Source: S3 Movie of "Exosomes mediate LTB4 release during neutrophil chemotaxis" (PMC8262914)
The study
The authors use human blood neutrophils and PLB-985 cells, a human line that can be differentiated into neutrophil-like cells, to study how the secondary chemoattractant leukotriene B4 (LTB4) is made and leaves cells during chemotaxis. 5-lipoxygenase (5-LO) is one of the enzymes that make LTB4.

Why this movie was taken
It is part of the live imaging of 5-LO. Differentiated PLB-985 cells expressing mCherry-tagged 5-LO (shown in greyscale; brighter means more mCherry-5LO) migrate under agarose on gelatin-coated glass in a gradient of the chemoattractant fMLP (about 50 pM/µm), 700 µm from the chemoattractant well. Filming began 30 min after fMLP was added. There is one panel, a single confocal slice at 1.5 µm. The direction of the gradient in the frame is not stated, and there is no scale bar. The printed clock runs from 00:00 to 04:46 min; the 144 frames imply about 2 s per frame, although the caption says every 30 s for 5 min.

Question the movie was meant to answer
Where is 5-LO in cells migrating in an fMLP gradient, and does its distribution change over time?

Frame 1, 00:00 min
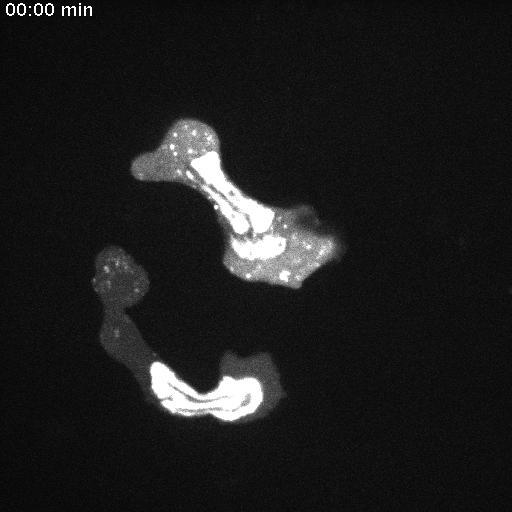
These are two neutrophil-like cells crawling under agarose, each normally driven by actin protrusion at the front and myosin contraction at the rear. fMLP is the primary attractant. It also prompts neutrophils to make LTB4, which relays the signal to neighbours. From other work, activation raises calcium and frees arachidonic acid, and 5-LO, working with FLAP at the nuclear envelope, converts it to LTA4, the precursor of LTB4. The movie asks where 5-LO sits during migration and whether it moves.

After 30 min in fMLP, both cells are already elongated and polarised, each with a broad, angular lamella that is probably the front and a rounded, trailing tail. Most mCherry-5LO lies in the lobed nucleus, which is stretched through the narrow cell body into parallel strands. This signal is saturated, so nucleoplasmic and envelope-bound enzyme cannot be separated here.

A weaker, diffuse pool fills the cytoplasm, more strongly in the upper cell. That cell also carries bright 5-LO puncta in both tail and lamella, whereas the lower cell's puncta cluster mainly in its tail, leaving its lamella nearly smooth. The puncta could be 5-LO on vesicles or aggregates of overexpressed protein; one frame cannot tell which, or show where they formed.

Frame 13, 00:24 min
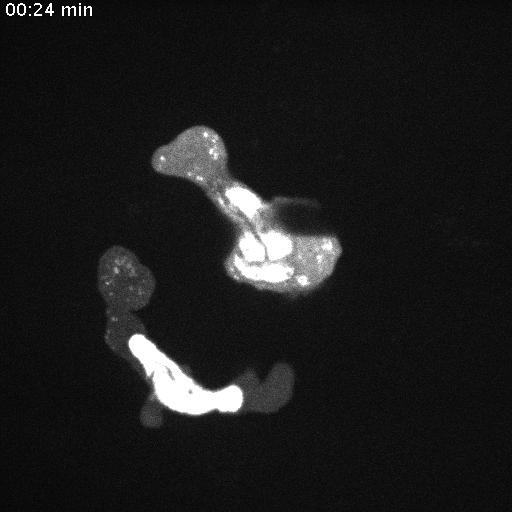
The two cells are moving their nuclei in opposite directions, and the nuclear 5-LO goes with them. In the upper cell, the tail retracts and the lobes slide through the narrow body to bunch behind the lamella, probably pushed by rear myosin contraction. The front edge gains little ground, so the cell mainly shortens. A faint flap already present beside the lamella hollows into a thin, curved arm that reaches only slightly further, so it is remodelled more than newly grown.

In the lower cell, the nucleus slips back toward the presumed tail, which hardly moves. A side lobe swells out within about 10 s, then the angular lamella remodels into smooth, rounded lobes between 00:10 and 00:16, possibly pressure-driven blebs. This makes my front–tail assignment less certain for this cell.

5-LO remains mostly nuclear, with no visible shift into the cytoplasm. The new lobes contain only the diffuse pool. In the upper cell, puncta persist in the lamella, and those in the tail regroup along its margins, probably carried by cytoplasmic flow as the nucleus leaves.

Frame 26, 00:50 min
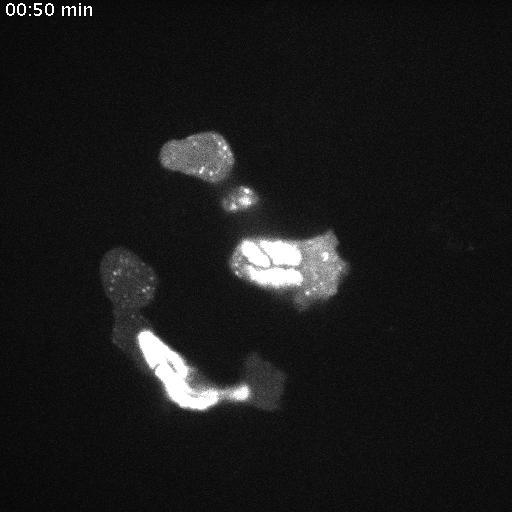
The upper cell now concentrates its nucleus and most of its 5-LO behind a spiky, probably actin-driven front, while its tail is left behind. The neck is still continuous at 00:34 and gone at 00:36, leaving a small, puncta-rich piece between the body and rounded tail. In that same 2 s step the lower cell's side lobe fades and both nuclei lose saturated area, so a shift of the slice is likelier than a neck snapped by rear contraction. The nuclei thin again by 00:50 as the level drifts further. The tail creeps slightly toward the body, which also fits a tether outside the 1.5 µm plane.

In the lower cell, the two front lobes merge into one angular lamella by 00:32, which weakens my bleb reading and supports this end as the front, although its edge then draws back slightly. The nucleus stops slipping tailward.

5-LO still shows no nuclear-to-cytoplasmic shift. The upper lamella's puncta rearrange within seconds, so they are mobile or passing through the slice.

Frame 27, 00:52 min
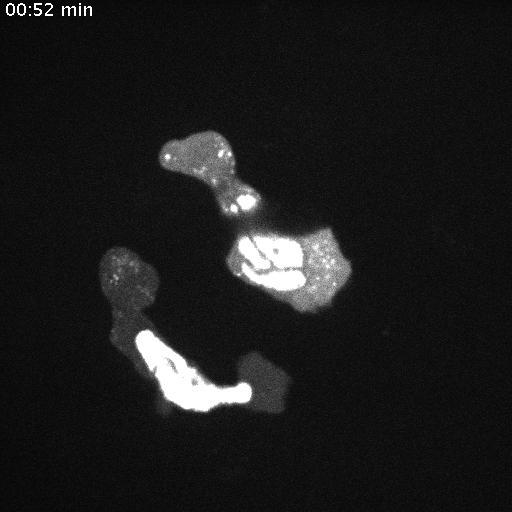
The upper cell's tail is probably still in one piece. Cytoplasm again joins the rounded tail to the small, puncta-rich piece, so the gap between them did not mark a break. Within 2 s the lower cell's nucleus also thickens and its narrow strand to the side lobe fills in, while the upper cell's spiky front becomes a fuller, angular lamella. Such simultaneous change in separate cells points to a shift in the optical slice, which also weakens my reading of the spikes as actin protrusions. Only a faint haze lies between this piece and the main body, so a thin tether there remains unproven.

The many small 5-LO puncta now seen across the upper lamella were probably already present at this level, so they are not evidence of recruitment. A saturated body in the tail piece could be a large 5-LO aggregate or a stranded bit of nucleus. Small dark holes in both nuclei show regions with less 5-LO, possibly nucleoli or gaps between lobes. Most 5-LO remains nuclear.

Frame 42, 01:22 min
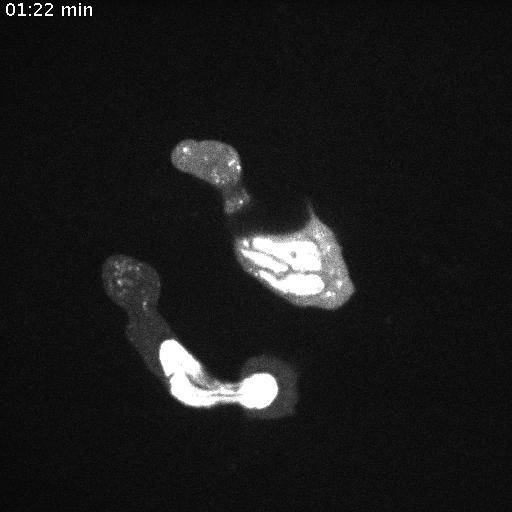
The lower cell is now driving its nucleus forward, reversing the earlier slip toward the tail. A narrow nuclear knob at the lamella swells steadily into a large round lobe, while the rear nuclear end leaves the tail side and the segment between thins into parallel strands. Nuclear material is probably being squeezed through the narrow body by rear contraction, or pulled from the front. With the lamella edge also gaining slightly, this supports that end as the front.

In the upper cell, the nucleus advances but the leading edge barely does, so the lamella shortens. Its side margin hollows, leaving a sharp spike, probably a still-attached retraction point. The rounded tail creeps toward the body and a faint haze spans the gap, favouring a tether. The tail piece's saturated body vanishes between 01:02 and 01:08, perhaps leaving the slice or moving through that tether.

5-LO stays mostly nuclear; the lower cell's bright strands could be envelope folds or thin lobe connections. Upper-lamella puncta change from many small ones to fewer, larger ones, which could reflect clustering or movement through the slice.

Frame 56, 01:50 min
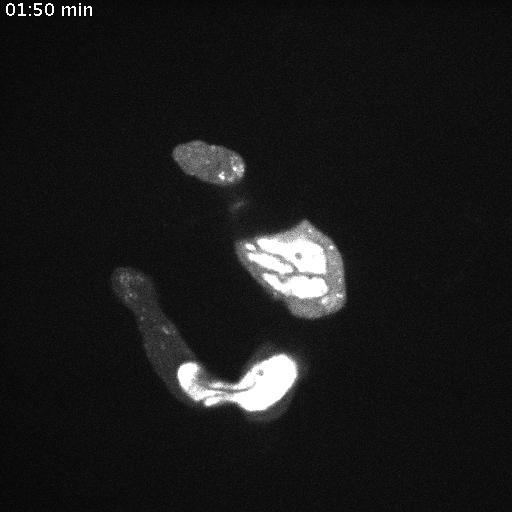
The lower cell is emptying its rear into its front. Its nucleus passes steadily through the narrow waist, so the front lobe grows from a ball into a large bean while the rear lobe shrinks. The tail bulb narrows and 5-LO puncta travel out of it through its neck into the body, which favours rear contraction pushing cytoplasm and nucleus forward together. The leading edge gains almost nothing, so the nucleus crowds the lamella, which also dims, perhaps partly by leaving the slice.

The upper cell's spike shortens gradually, as expected of a releasing retraction point, and the front rounds and bulges at one side. Its tail stalls and narrows, with puncta concentrated at the end facing the body. The linking piece fades to haze, so it has thinned or lifted; the tether remains unproven.

5-LO stays nuclear. One dark hole in each nucleus persists and moves with its lobe, favouring nucleoli over gaps. Upper-lamella puncta briefly become a cluster of small spots again around 01:46, weakening the idea of progressive clustering.

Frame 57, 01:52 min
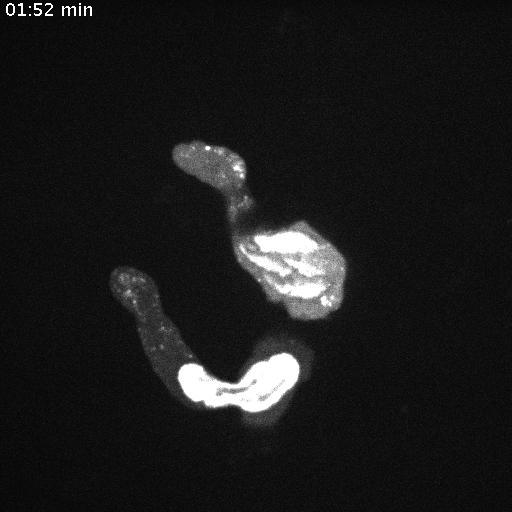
The upper cell is still in one piece: a strand of cytoplasm now runs from its rounded tail, through the puncta-bearing link, to the rear of the main body. This settles the tether question. The bridge could not have formed in 2 s, so it was probably lying outside the slice, and both cells change together here as they did at 00:52.

That shift also shows the nuclei at another level. The upper nucleus becomes several thinner lobes with cytoplasm between them, while the lower nucleus's rear lobe and waist fill in and long clefts appear, probably folds or gaps between lobes. The rear lobe's earlier shrinkage was therefore partly a slice effect, though the front lobe's steady growth still supports forward movement. The lower lamella reappears around the nucleus, so its dimming was not retraction.

The upper cell's smaller saturated area is not evidence of 5-LO leaving the nucleus. Puncta sharpen in both tails and at one corner of the upper lamella, with no sign of new recruitment.

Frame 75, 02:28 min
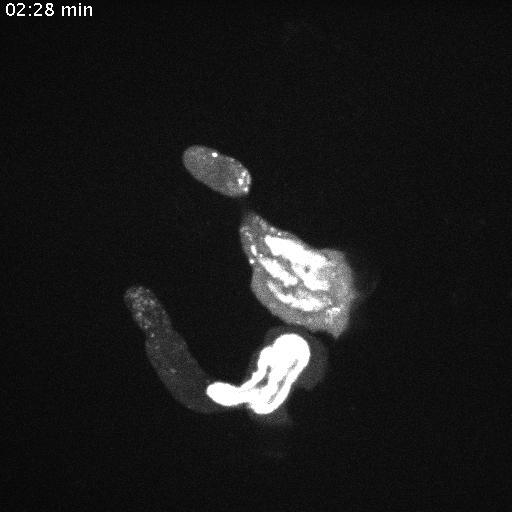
Both cells are now gaining ground at the front while drawing in their rears. In the lower cell the tail tip follows the body and the lamella edge advances, so the cell moves forward rather than just emptying its rear. Its rear nuclear lobe narrows as it slides into the body, and a constriction forms behind the puncta-rich tail tip, both fitting rear myosin contraction.

In the upper cell, the linking piece looks suddenly wider and full of 5-LO puncta at 02:04. Both nuclei lose saturated area in the same step, so much of this is probably a slice shift toward the glass. The piece then shortens into a pointed rear that keeps its puncta. Its junction with the rounded tail fades to haze between about 02:10 and 02:16. Real thinning is likely, but the upper nucleus's section enlarges over the same period, so a slow drift away from the glass may contribute and a tether may persist. One front corner extends into a point, bringing the cells almost into contact, and a faint veil of probably thin lamella spreads ahead of the front from about 02:24. Whether the cells attract each other is unknown.

5-LO remains mostly nuclear. The upper lamella's puncta scatter and then gather near that corner, without steady accumulation.

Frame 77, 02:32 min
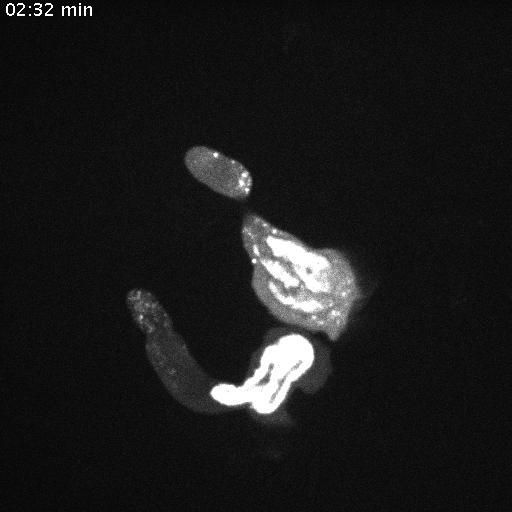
Both cells keep crawling by the same coordinated front advance and rear retraction, with only small gains in 4 s. In the lower cell, the tail tip, rear nuclear lobe and lamella edge all inch forward while the curved outer flank of the tail stays put. This argues against stage drift and fits rear contraction feeding material into the front. In the upper cell, the rounded tail creeps forward at about the body's pace, so the hazy gap stays the same width. That fits a surviving tether, though a detached fragment moving by itself could look similar.

5-LO stays nuclear. In the upper lamella, the corner group of puncta scatters along the front by 02:30, then appears as fewer, brighter spots by 02:32, again without steady build-up. In contrast, the puncta at the tail's body-facing end and one on the rear flank hold their places, so they may be anchored or crowded, while those at the front probably ride moving cytoplasm or cross the slice.

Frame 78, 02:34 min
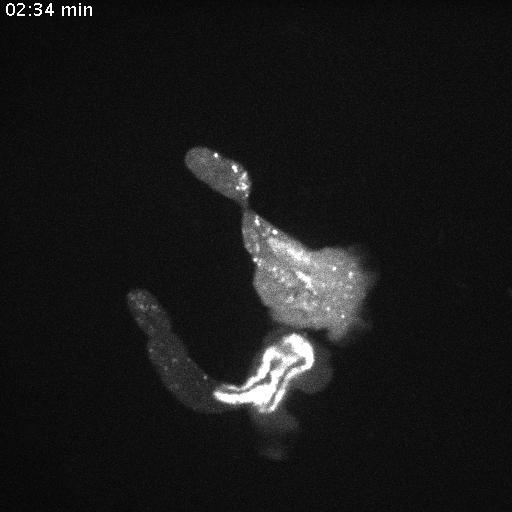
The upper cell's tail is still attached: a narrow cytoplasmic neck now joins it to the pointed rear of the body. It could hardly have formed in 2 s, so the neck was probably outside the slice. This rules out the detached-fragment reading I left open at 02:32, and the 02:28 pinch did not sever the tail.

The slice has probably moved closer to the glass, because both cells change at once. Most of the upper nucleus disappears, leaving faint strips beneath a broad, ragged lamella. The lower cell reveals faint extensions on the side away from its neighbour, probably thin lamella along the substrate.

The upper nucleus's dimming is therefore not 5-LO export. In the lower nucleus, bright, winding bands now border darker clefts and a dim patch in the front lobe. These may be folded lobes cut near their underside, or 5-LO enriched at the envelope. Scattered front puncta show no clear recruitment, while those at the tail's body-facing end largely stay put.

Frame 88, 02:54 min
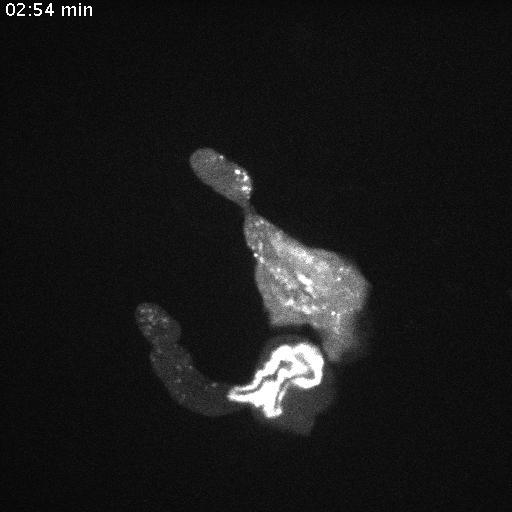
Both cells keep crawling, and their fronts now crowd each other. The lower cell draws in its tail: the tip creeps forward and the constriction behind it deepens into a distinct bulb, while the rear end of the nucleus also advances, as rear contraction would produce. Its two faint lobes appear as one angular lamella between 02:44 and 02:48. The upper cell's ragged edge smooths at about the same time, so a small slice shift may have revealed lamella already joining them, rather than rapid protrusion.

The upper cell pushes one front corner alongside its neighbour, and its margin bows inward around the neighbour's nuclear end. This looks like steric deflection, though attraction cannot be excluded. Its stretched neck still holds the tail.

5-LO remains mostly nuclear in the lower cell. The winding bands persist as the nucleus bends and moves, so they are stable structure, either folds or envelope-enriched enzyme. Upper-lamella puncta lie more along the base of the advancing corner by 02:54, probably carried by flow; lasting recruitment is not shown.

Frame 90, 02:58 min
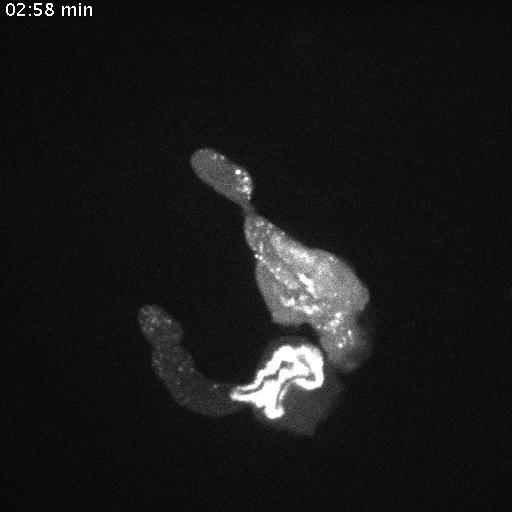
The upper cell is pushing its front corner further past its neighbour, probably by actin-driven protrusion, and 5-LO puncta follow it in. The corner lengthens and broadens steadily over 4 s, following the side of the lower cell's nuclear end. Puncta that lay mainly at its base at 02:54 are spread through it by 02:58. Both nuclei look much the same at these two times, so the slice level is similar and cytoplasm carrying puncta into the new protrusion is likely. Binding at the front remains possible, but is not shown.

The lower cell's tail tip and rear nuclear end creep forward, and its lamella gains slightly on the side below the neighbour, consistent with continued rear contraction. The upper tail barely moves, still held by its neck.

Both cells' nuclear signals dim at 02:56 and recover within 2 s, too fast for 5-LO export and return; a brief slice shift fits better. The lower nucleus's winding bands persist at both levels, but folds and envelope enrichment remain unresolved.

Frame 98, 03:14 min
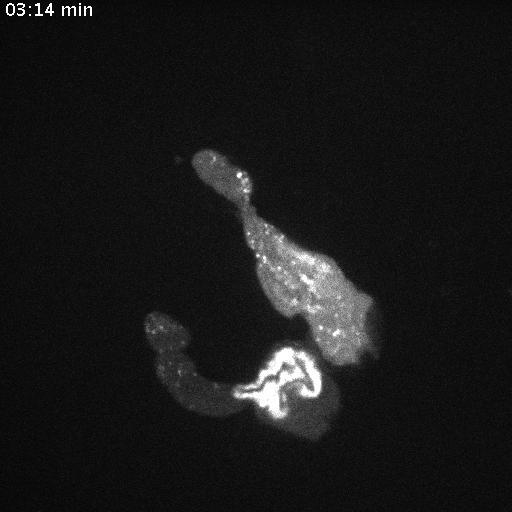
The upper cell is turning its side corner into its main front. Over about 10 s the notch between the corner and the older edge fills in, the corner brightens to match the body, and the body behind narrows. Actin protrusion is probably drawing or receiving cytoplasm squeezed forward from the cell body. The front slides past the lower nucleus with little further gain, while the held tail stretches the rear into a longer taper.

The lower cell's tail tip creeps forward and its bulb stays pinched. The rear nuclear end barely moves and the lamella rounds, so rear contraction is gathering cytoplasm faster than it moves the nucleus.

5-LO puncta in the upper front loosen at 03:08 and tighten again at 03:10, yet a central group stays at about the same place from 03:02 to 03:14. Some vesicles or aggregates may therefore be held together there while others come and go; whether they were recruited is not shown. Puncta on the rear flank and in the tail also hold their places. Both nuclei look thinner at 03:14, probably a slice shift rather than 5-LO export, and the front group thins in that same frame, so its thinning need not be dispersal. The lower nucleus then shows bright bands around dimmer areas, compatible with envelope enrichment but still not separable from folding.

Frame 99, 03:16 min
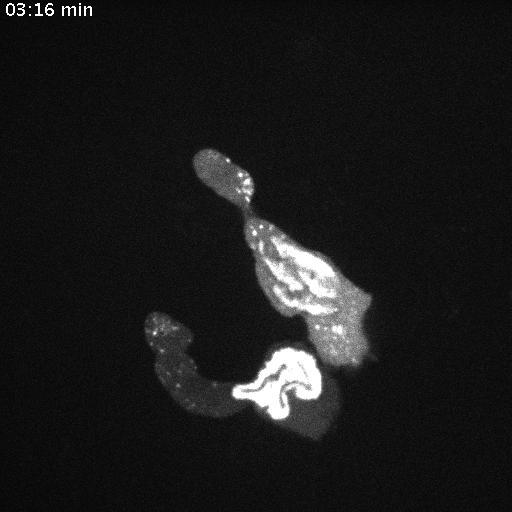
The upper cell still keeps most of its 5-LO in its nucleus, which lies as several long lobes along the cell body, from near the neck to the base of the new front. The front itself contains no nucleus. These lobes appear within 2 s in an almost unchanged outline, while the lower nucleus fills in and the upper cell's faint outer lamella fades. The slice has therefore probably moved away from the glass, and this is not sudden nuclear import. The short bright patches in the upper body at 03:14 line up with these lobes, so some were probably their undersides, not puncta.

In the lower nucleus, most of the dim area between bands becomes saturated, leaving narrow, winding clefts. This favours closely folded lobes and weakens the envelope-enrichment reading I gave at 03:14, although saturation could still hide a brighter rim.

A few puncta in the upper front stay roughly in place and those at the tail's body-facing end sharpen, with no sign of new recruitment. Neither cell moves appreciably.

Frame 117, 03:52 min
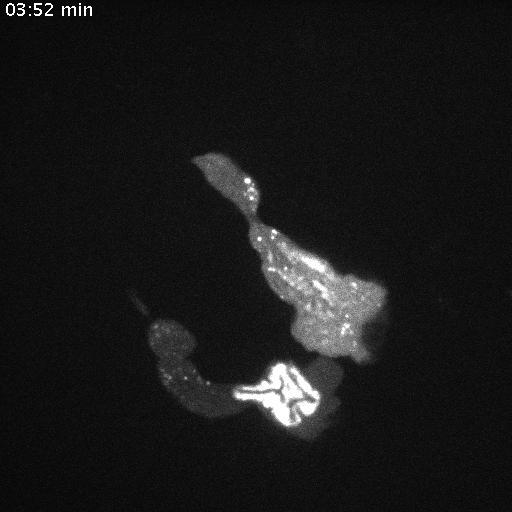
The upper cell has reopened its older front corner instead of committing to the side one, so my 03:14 reading of a single main front was premature. The older corner extends while the side protrusion widens, leaving a notch spanned by faint, probably thin lamella. Two actin-driven fronts may be competing, with the neighbour possibly limiting one.

At 03:30 the upper cell's neck vanishes while both nuclei fill in, then it returns as the nuclei lose saturated area in steps until 03:40. This is probably the slice rising and then dropping toward the glass, not a broken neck or 5-LO leaving. The drop helps expose thin processes behind both tails, probably retraction fibres still stuck to the gelatin. The level then holds, so two later changes are probably real: the upper tail draws out into a pointed end, and the lower cell pushes a small lobe beside its nucleus, seen by 03:48. Both tails creep forward.

The lower nucleus's clefts widen and branch, favouring folds, though its bright margins keep envelope enrichment possible. The upper front's central puncta group keeps its place from 03:16 to 03:36, thins as the slice drops, and is compact again near the notch by 03:46. It therefore persists for tens of seconds, though what holds it is unknown.

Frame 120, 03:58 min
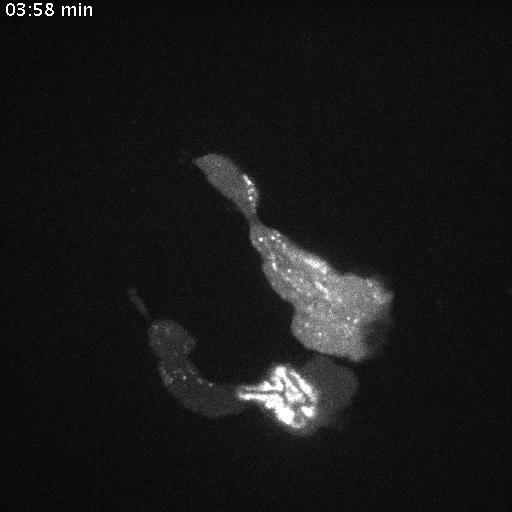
Both cells push their fronts outward while their rears stay almost still, so protrusion is briefly ahead of retraction. In the lower cell, the two small lamellar lobes join by 03:54, then widen into one broad, angular lamella by 03:56 and stop. The nucleus changes little during that widening, which favours actin-driven spreading. The lamella takes in diffuse 5-LO, but no nucleus or puncta.

In the upper cell, the older corner gains a little more ground and ends in a ragged edge, while the side protrusion loses its spike and smooths. Neither front has won.

Both nuclei lose saturated area in a single step at 03:54, as the lower tail's fibre grows clearer, so a slice shift toward the glass is likelier than 5-LO export. The puncta cluster near the notch thins in that same step and stays as a few spots, so it has probably left the plane at least partly rather than dispersed. Several puncta appear in the older corner, which fits transport or slice crossing. Tail puncta barely move.

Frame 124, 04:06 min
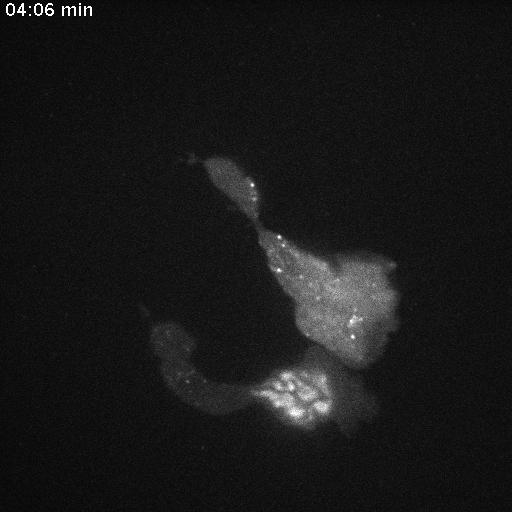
The upper cell now merges its two competing fronts into one broad lamella. The older corner is wider and the faint lamella across the notch brighter by 04:00–04:02, probably through actin-driven spreading, and the joined, ragged front is still there at 04:06. Its fibre-bearing tail end has been drawn forward, so rear retraction has resumed. In the lower cell, the nucleus moves forward and its rear end tapers, as rear contraction would produce, while the lamella splits into lobes from 04:00.

Most of this appears between 03:58 and 04:00. The lower nucleus advances by almost a tenth of its length in that one step, over 20 times its usual shift, while the tails and the upper body move by different amounts. A stage shift would move everything equally, so more time has probably passed here than the clock shows. A true burst of movement remains possible, and speeds across this step are unreliable.

The upper front's puncta form a compact cluster near the closing notch at 04:00, an elongated one at 04:02, and a smaller one at 04:06, in the same region as before. Focus is lost at 04:04 and probably returns at a slightly different level, so the dimmer nuclei are not evidence of 5-LO export. The lower nucleus, now less saturated, resolves into bright, rounded patches separated by clefts, more like folded lobes than envelope rims.

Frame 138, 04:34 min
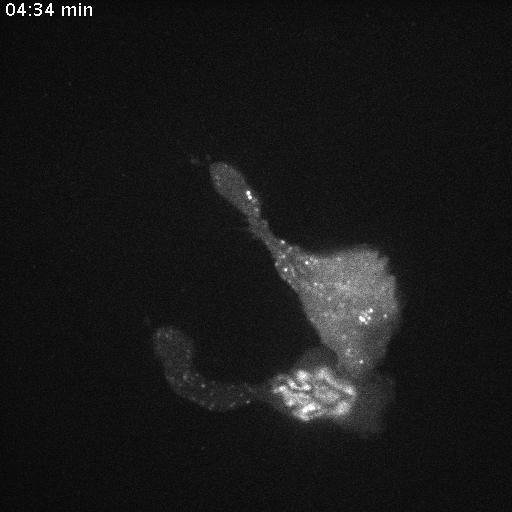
The lower cell now moves its nucleus forward into a rebuilt lamella. Its separate lobes rejoin by about 04:16 into one angular sheet that keeps advancing. The nucleus moves most clearly after 04:24, leaving a longer neck behind it while the tail tip barely creeps, so front protrusion again leads tail retraction.

In the upper cell, the merged front rounds off its remaining notch and pushes a corner further past the neighbour's nucleus. The flank facing that neighbour draws in and straightens, and the rear tapers into a longer, thicker neck with fine side fibres, probably retraction fibres. Cytoplasm is being gathered forward while the tail lags.

5-LO puncta in the upper front string out by 04:20, then draw back by 04:24 into a cluster that persists and brightens against the cytoplasm to 04:34. A central group lasts throughout, so it may be vesicles or aggregates held together; the brightening could be compaction or arrival, and neither proves recruitment. The lower nucleus's patches join into winding bands. Its outer zone is only about a tenth brighter than its interior, much as at 04:12, so this is at most weak evidence of envelope enrichment and folding still fits.

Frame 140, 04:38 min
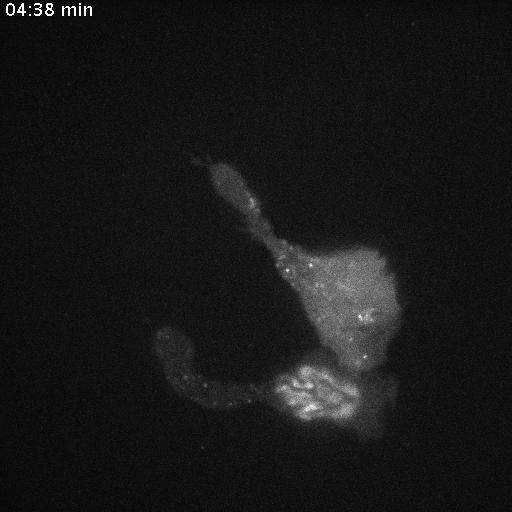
Both cells change little in these 4 s, beyond a slight continued advance by the lower cell. Its nucleus edges further into the lamella, whose outer margin also gains marginally while the tail tip stays put, continuing the pattern of the front moving ahead of tail retraction. The upper cell's broad front, stretched neck and stuck rear fibres keep nearly the same outline.

5-LO remains concentrated in the lower nucleus, and its winding bands return in much the same arrangement after a loss of focus at 04:36, so they are a stable structure. They are softer now, and the bright margin stands out less from the interior, so the envelope-enrichment hint from 04:34 depends partly on slice level; folding still fits.

In the upper cell, the front cluster fades to one bright spot with haze around it, and the tail's bright pair dims too. Because puncta fade in both cells after refocusing, they have probably left the slice rather than dissolved or released 5-LO. Two puncta near the neck keep their places.

